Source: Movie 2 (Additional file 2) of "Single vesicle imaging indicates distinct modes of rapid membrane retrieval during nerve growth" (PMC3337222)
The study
The authors culture spinal neurons from stage 22 Xenopus laevis embryos on uncoated glass, briefly label the surface membrane of single growth cones (the motile tips of growing axons) with a dye, and film where and when membrane is taken back into the cell.

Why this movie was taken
It is one of the basic recordings of untreated growth cones, chosen to look at the lateral margin of a lamellipodium. A micropipette about 100 µm in front of the growth cone gives a short pulse of FM 5-95, a lipophilic dye that is bright in membrane. Dye on the surface washes off quickly, while dye enclosed in internalised membrane is retained. Single panel, greyscale confocal fluorescence, one image per second; the printed clock (min:s) runs from 00:00 to 00:26. A static yellow arrow, added by the authors and cited at 00:16, marks the margin of interest. Scale bar 5 µm.

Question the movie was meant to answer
Do the shape and dye labelling of the lamellipodial margin change after the dye pulse, and if so, how, where and when?

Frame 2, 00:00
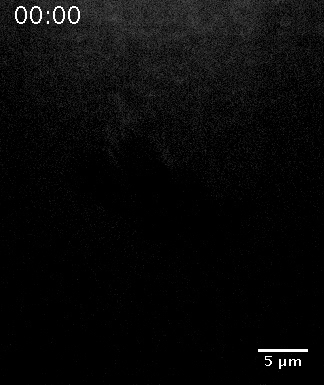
The growth cone is the motile tip of a spinal axon. Its flat lamellipodium and finger-like filopodia are driven by actin, which assembles at the margin and flows rearward, while microtubules and organelles fill the thicker central domain behind. The plasma membrane over this sheet is not static: exocytosis adds to it and endocytosis removes it, by routes that in other cells range from small clathrin-coated pits to large macropinosomes formed when ruffling margins fold over and seal. FM 5-95 can tell surface from interior because it slips into the outer leaflet, fluoresces there, cannot flip across, and washes out unless its membrane has been pinched off inside. The experiment therefore asks whether the lateral margin changes shape and traps dye, and where and when.

At this moment the growth cone is essentially unlabelled. The dye is only just arriving from the pipette ahead of it, as a weak haze that fades toward the axon side, and the cell probably accounts for the darker area that excludes this haze. Slightly brighter, ill-defined strips flank that area's front and may be the first membrane taking up dye, though they are barely above noise. No internal dye-filled compartment is visible, so any that appears later should derive from membrane labelled by this pulse.

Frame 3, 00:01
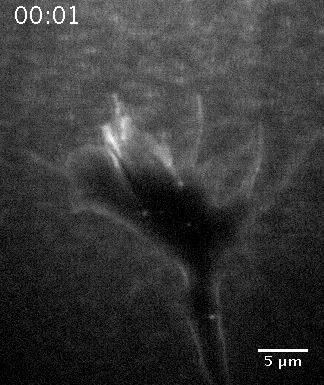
The growth cone's surface membrane is now picking up FM 5-95 as the dye sweeps over it. Within a second, the dye has inserted into the outer leaflet from filopodial tips to axon shaft, revealing a broad lamellipodium flaring to one side and several filopodia ahead. This is labelling of existing shape, not growth. Most of the area inside the outline is still darker than the bath around it, so the cell excludes dye there: dye cannot cross into the cytoplasm, and it has probably not yet reached the membrane pressed against the glass.

The brightest streaks, at the front, match the faint strips seen earlier, supporting their being first-labelled membrane. They are probably ruffles or folds, where stacked or edge-on membrane packs more dye into the optical section; early exposure may add to this. The flared lamellipodium's margin is still a thin, fairly even line.

A few puncta lie within the dark area and axon. With dye still in the bath, they could be surface pits, very early endosomes or autofluorescent organelles; only washout can show whether dye is trapped.

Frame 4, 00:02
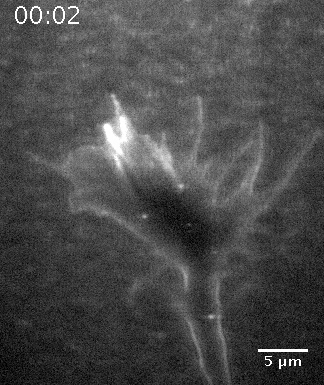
The growth cone's outer membrane is still loading with FM 5-95, and the thin lamellipodium is now filling in behind its outlined margin. The dark area shrinks from the rim toward the growth cone's centre and neck, as expected if dye creeps in from the edges, in the bath under the cell or within the membrane, and reaches the membrane facing the glass last. A thicker central domain, with more dye-free cytoplasm in the optical section, may add to the remaining darkness.

The frontal ruffles or folds brighten most, as expected where membrane is stacked. Filopodia and axon edges sharpen in place, so they have gained dye rather than grown.

The flared lateral margin keeps its shape and remains a thin line, with no clear infolding. The internal puncta persist and the one nearest this margin brightens, but with dye still outside, this does not yet show internalisation.

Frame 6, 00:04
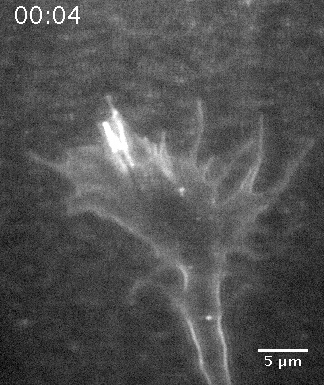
The growth cone's outer membrane now labels almost evenly across the sheet, as the central dark zone fills diffusely over two seconds. Because the label rises without forming outlined compartments, FM 5-95 is more likely reaching the membrane facing the glass, from the bath beneath or by diffusing within the membrane, than entering the cytoplasm. The centre still lags slightly, so thickness contributes little to the darkness and late labelling explains most of it.

The frontal ruffles rearrange within seconds, their V shape becoming two near-parallel streaks, probably as actin reshapes the folds. At the flared side, the margin is less crisp and a faint band now runs inward from its notch. This could be the start of a ruffle, but no closed fold is visible.

The punctum nearest that margin is gone by 00:03, so it left focus or was lost in the rising signal. The one behind the second ruffle shifts slightly rearward, and the axonal one persists, but surface dye remains, so trapping is unproven.

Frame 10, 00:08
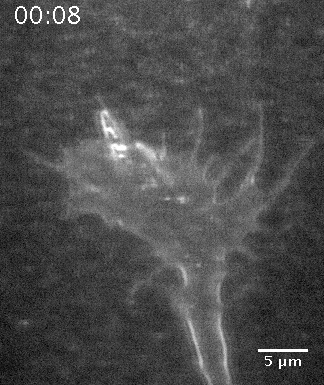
The growth cone is reorganising its frontal ruffles, where folded membrane may be closing into compartments. The two parallel folds break into a mesh at 00:05 and settle by 00:08 into a loop with two short bars at its base. This remodelling probably reflects actin-driven folding or collapse; the outlines could be dye-lined compartments or folds still open to the bath. The second ruffle sharpens into a rod, and small irregular spots appear behind the folds, perhaps fragments of ruffle membrane.

The punctum behind that ruffle moves about a micrometre rearward in four seconds and gains a fainter neighbour, consistent with transport of an internal vesicle or with carriage by actin flow. The axonal punctum drifts toward the shaft's edge and is lost.

Filopodia lose roughly a tenth to a fifth of their label, suggesting that surface dye is beginning to wash out there, while the axon's edges are still gaining dye as the pulse passes back along the shaft. Retention is therefore still untested. At the flared side, the faint band near the notch now carries a short brighter streak, but the margin has not clearly folded or closed.

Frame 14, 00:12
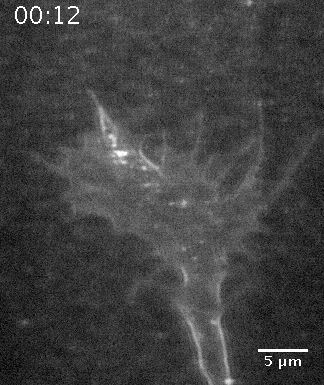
The growth cone is collapsing its frontal ruffles, and the folded membrane appears to be resolving into small dye-holding spots. The front loop narrows into a tapered spike with a beaded inner edge, so it was more likely a fold still open to the bath than a sealed compartment. The second ruffle thins abruptly at 00:10 to a fine curved line as spots emerge just behind it. They may be vesicles pinched from the ruffle, or leftover fragments of a surface fold.

Filopodia have lost roughly 40% of their peak label as surface dye washes out, but the lamellipodial sheet has lost only a tenth or so; much of its apparent dimming is the dye haze thinning. The spots at the ruffle's base and the punctum behind stay bright, which begins to favour trapped dye, but the test is incomplete. The punctum has moved rearward by under half a micrometre. Deeper in, a few small puncta appear near the growth cone's neck around 00:11 and move slightly forward, far from any ruffle; they may be endosomes formed there or carried up from the axon.

At the flared side, the rear corner draws inward by about a micrometre and the streak near the notch fades into a diffuse band, probably a local retraction. No dye-lined fold has formed there.

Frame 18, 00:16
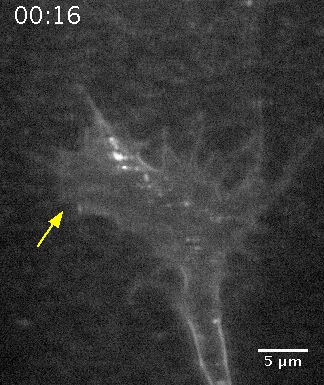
The growth cone now holds dye in discrete spots where its frontal ruffle collapsed. The last loop closes into a plain spike that fades with the filopodia, while a short row of spots at its base stays bright and shifts only slightly rearward. This contrast strengthens the case that the spots are internalised vesicles, probably pinched from the collapsing fold. Tightly packed folds that wash out slowly could look similar, since the sheet still keeps about four-fifths of its label. The spots behind the second ruffle persist as its curved line dims, the older punctum hardly moves, and small puncta remain in the central domain near the neck.

The flared side now moves in two directions. Its rear corner draws inward by about another half micrometre, while the outer edge beside it spreads outward by 0.5 to 1 µm and starts to fill the notch, probably by local actin-driven protrusion. From 00:14 the corner carries a small bright streak, and the adjoining rear edge stands out as a band that brightens slightly while the sheet does not. Membrane is probably bunching or starting to curl up there. The margin has not formed a closed, dye-lined compartment, so this could still be surface membrane.

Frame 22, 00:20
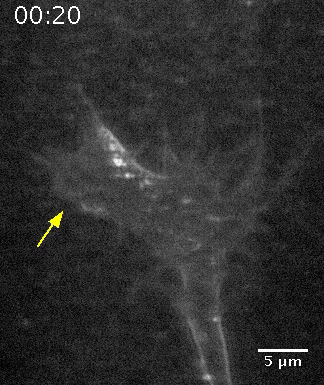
The growth cone is folding or retracting more of its frontal margin, while at the flared side it gathers rear-edge membrane into a compact, brightening patch. At the front, the faint web between spike and curved ruffle disappears between 00:17 and 00:18, and one continuous bright edge replaces it. Because surface dye is still washing out, this brightening probably means labelled membrane being stacked or tilted edge-on. The frontal collapse was therefore not finished at 00:16. Spots at its base persist, now with small dark gaps among them; these could be vesicle lumens or spaces within a tangled fold.

The rear-edge band shortens from nearly 4 to about 2.5 µm and its outer end moves inward by about half a micrometre. The outer edge spreads outward by another half micrometre or more over the same time, so the margin straightens because its notch fills as well as because its corner retracts. The patch now stands about two and a half times above the sheet, having brightened while the sheet dimmed. This fits a rolled or doubled-over margin, possibly an early step toward internalisation. No sealed compartment is evident, and simple retraction could also bunch membrane here.

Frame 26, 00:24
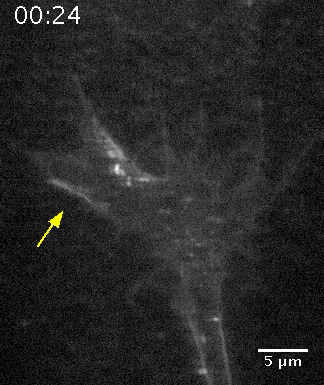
The growth cone is now folding its flared lateral margin into a continuous ridge, turning the compact patch at its rear edge into a structure almost 7 µm long. A faint extension appears along the margin toward its outer corner at 00:21, joins the patch by 00:22, then brightens and narrows through 00:24, as this stretch of edge moves inward by roughly half a micrometre. Along its outer half the ridge goes from barely above the sheet to two or three times as bright, yet the label summed over the flared region stays level. The gain must therefore come from already labelled membrane being doubled, rolled up or tilted edge-on, probably by actin-driven ruffling. Retraction that merely bunches membrane at the corner, as I allowed at 00:20, now fits poorly. A ridge like this could seal off membrane from the bath, but no lumen or separation from the edge is visible, so it may still be open.

At the front, spots persist but regroup, the brightest cluster shifting rearward by about 0.7 µm as the neighbouring edge dims. This further favours trapped dye there. Filopodia have lost most of their label, but the sheet and axon edges still hold a good part of theirs, so exposed membrane is not yet clear.

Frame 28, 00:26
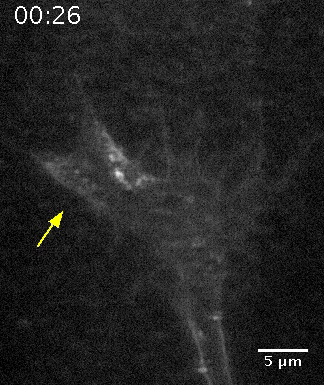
The growth cone's flared lateral margin appears to fold inward onto the lamellipodium, and the folded membrane begins to break up. By 00:25 the narrow ridge, about 0.6 µm wide, has broadened to 1.5 to 2 µm, with an irregular, partly looped inner border. Its inner side lies over a micrometre inside the former crest, a jump made in one second, while the summed label of the flared region does not fall; existing membrane has therefore been laid inward. By 00:26 this band has become a patchy zone with a few faint spots 1 to 1.5 µm inside the new edge, and the outer half of the margin has moved inward by about half a micrometre. A raised ruffle that topples backward would do this, probably driven by actin and rearward flow; a ridge that simply flattens and crumples is less likely but not excluded.

The spots, each near the resolution limit at about 0.4 µm, could be small vesicles pinching from the fold or remnants of a crumpled surface. No large, dye-lined vacuole forms. The recording ends before washout can decide. At the front, the bright spots persist and drift another half micrometre rearward, so retention is best supported there, though labelled sheet and axon edges still keep it short of proof.

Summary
The growth cone is a flat membrane sheet whose margin can ruffle, fold, protrude and retract within seconds. FM 5-95 labels its outer leaflet at 00:01–00:04, reaching the membrane against the glass last. Exposed dye then clears unevenly: by 00:26 filopodia keep about a third of their peak label, axon edges about two-fifths, and the sheet more than half. Dye that stays bright in one place therefore suggests, but does not prove, internalised membrane. At the front, tall ruffles or folds rearrange from 00:04 and collapse, with a further fold at 00:17–00:18. They leave bright spots that hold their brightness and drift rearward, as expected for vesicles from a collapsed ruffle, though unsealed folds remain possible. At the flared side, the margin is a thin line at first. Its rear corner draws inward from 00:08 while the outer edge beside it spreads outward from about 00:12. Membrane gathers in a patch that brightens through 00:20, forms a ridge almost 7 µm long by 00:24, broadens inward at 00:25 and becomes patchy with faint spots at 00:26. Actin probably drives these movements, but it is not labelled here.

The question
Yes: both shape and labelling change at the lateral margin, and the movie answers this clearly. An even, thin edge (00:02) retracts at its rear corner (00:08–00:16), straightens as its notch fills (00:12–00:20), gathers dye-bright membrane (00:14–00:20), folds into a long ridge (00:21–00:24), then broadens inward and breaks up just inside the edge (00:25–00:26). The ridge brightens while the label summed over the flare stays level, so existing labelled membrane was doubled, rolled or tilted there. Whether it was taken into the cell is answered only partly. A fold toppling inward is a known first step of macropinocytosis, whose vesicles exceed about 0.2 µm [PMC2966440], but the spots here are too near the resolution limit to classify and no sealed compartment is visible. A companion film of the same study, in unlabelled transmitted light, shows another growth cone's lateral margin rising into a thick ridge within 20 seconds, with small rounded profiles behind it by 24 seconds. The authors title that film small endocytic vesicle hot-spots, so many small vesicles are the likelier outcome here too. This movie stops before washout can separate vesicles from crumpled surface.

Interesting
1. Frontal spots form where the ruffle collapses, and the brightest cluster lies about 2 µm farther rearward at 00:26 than at 00:12. Retrograde actin flow may carry new endosomes. The drift is fairly certain, but the spots regroup and their identity is not. Imaging labelled actin with a fluid-phase dextran, then stripping surface dye, would test this.

2. The flared lamellipodium spreads outward by about 1.5 µm between 00:12 and 00:20, before its edge folds. Brief protrusion may supply membrane for a ruffle. The spread is steady and fairly certain; the causal link is a guess from one event. A permanent membrane marker, with drugs blocking Arp2/3 or myosin II, would show whether protrusion is needed for folding.

3. Small dye-bright puncta appear near the growth cone's neck from about 00:11, move forward slightly and then persist in the central domain, away from any ruffle. They may be endosomes formed locally or carried up from the axon. Their appearance is clear, their origin unknown. Labelling only the axon, or only the front, and following the puncta would separate these explanations.

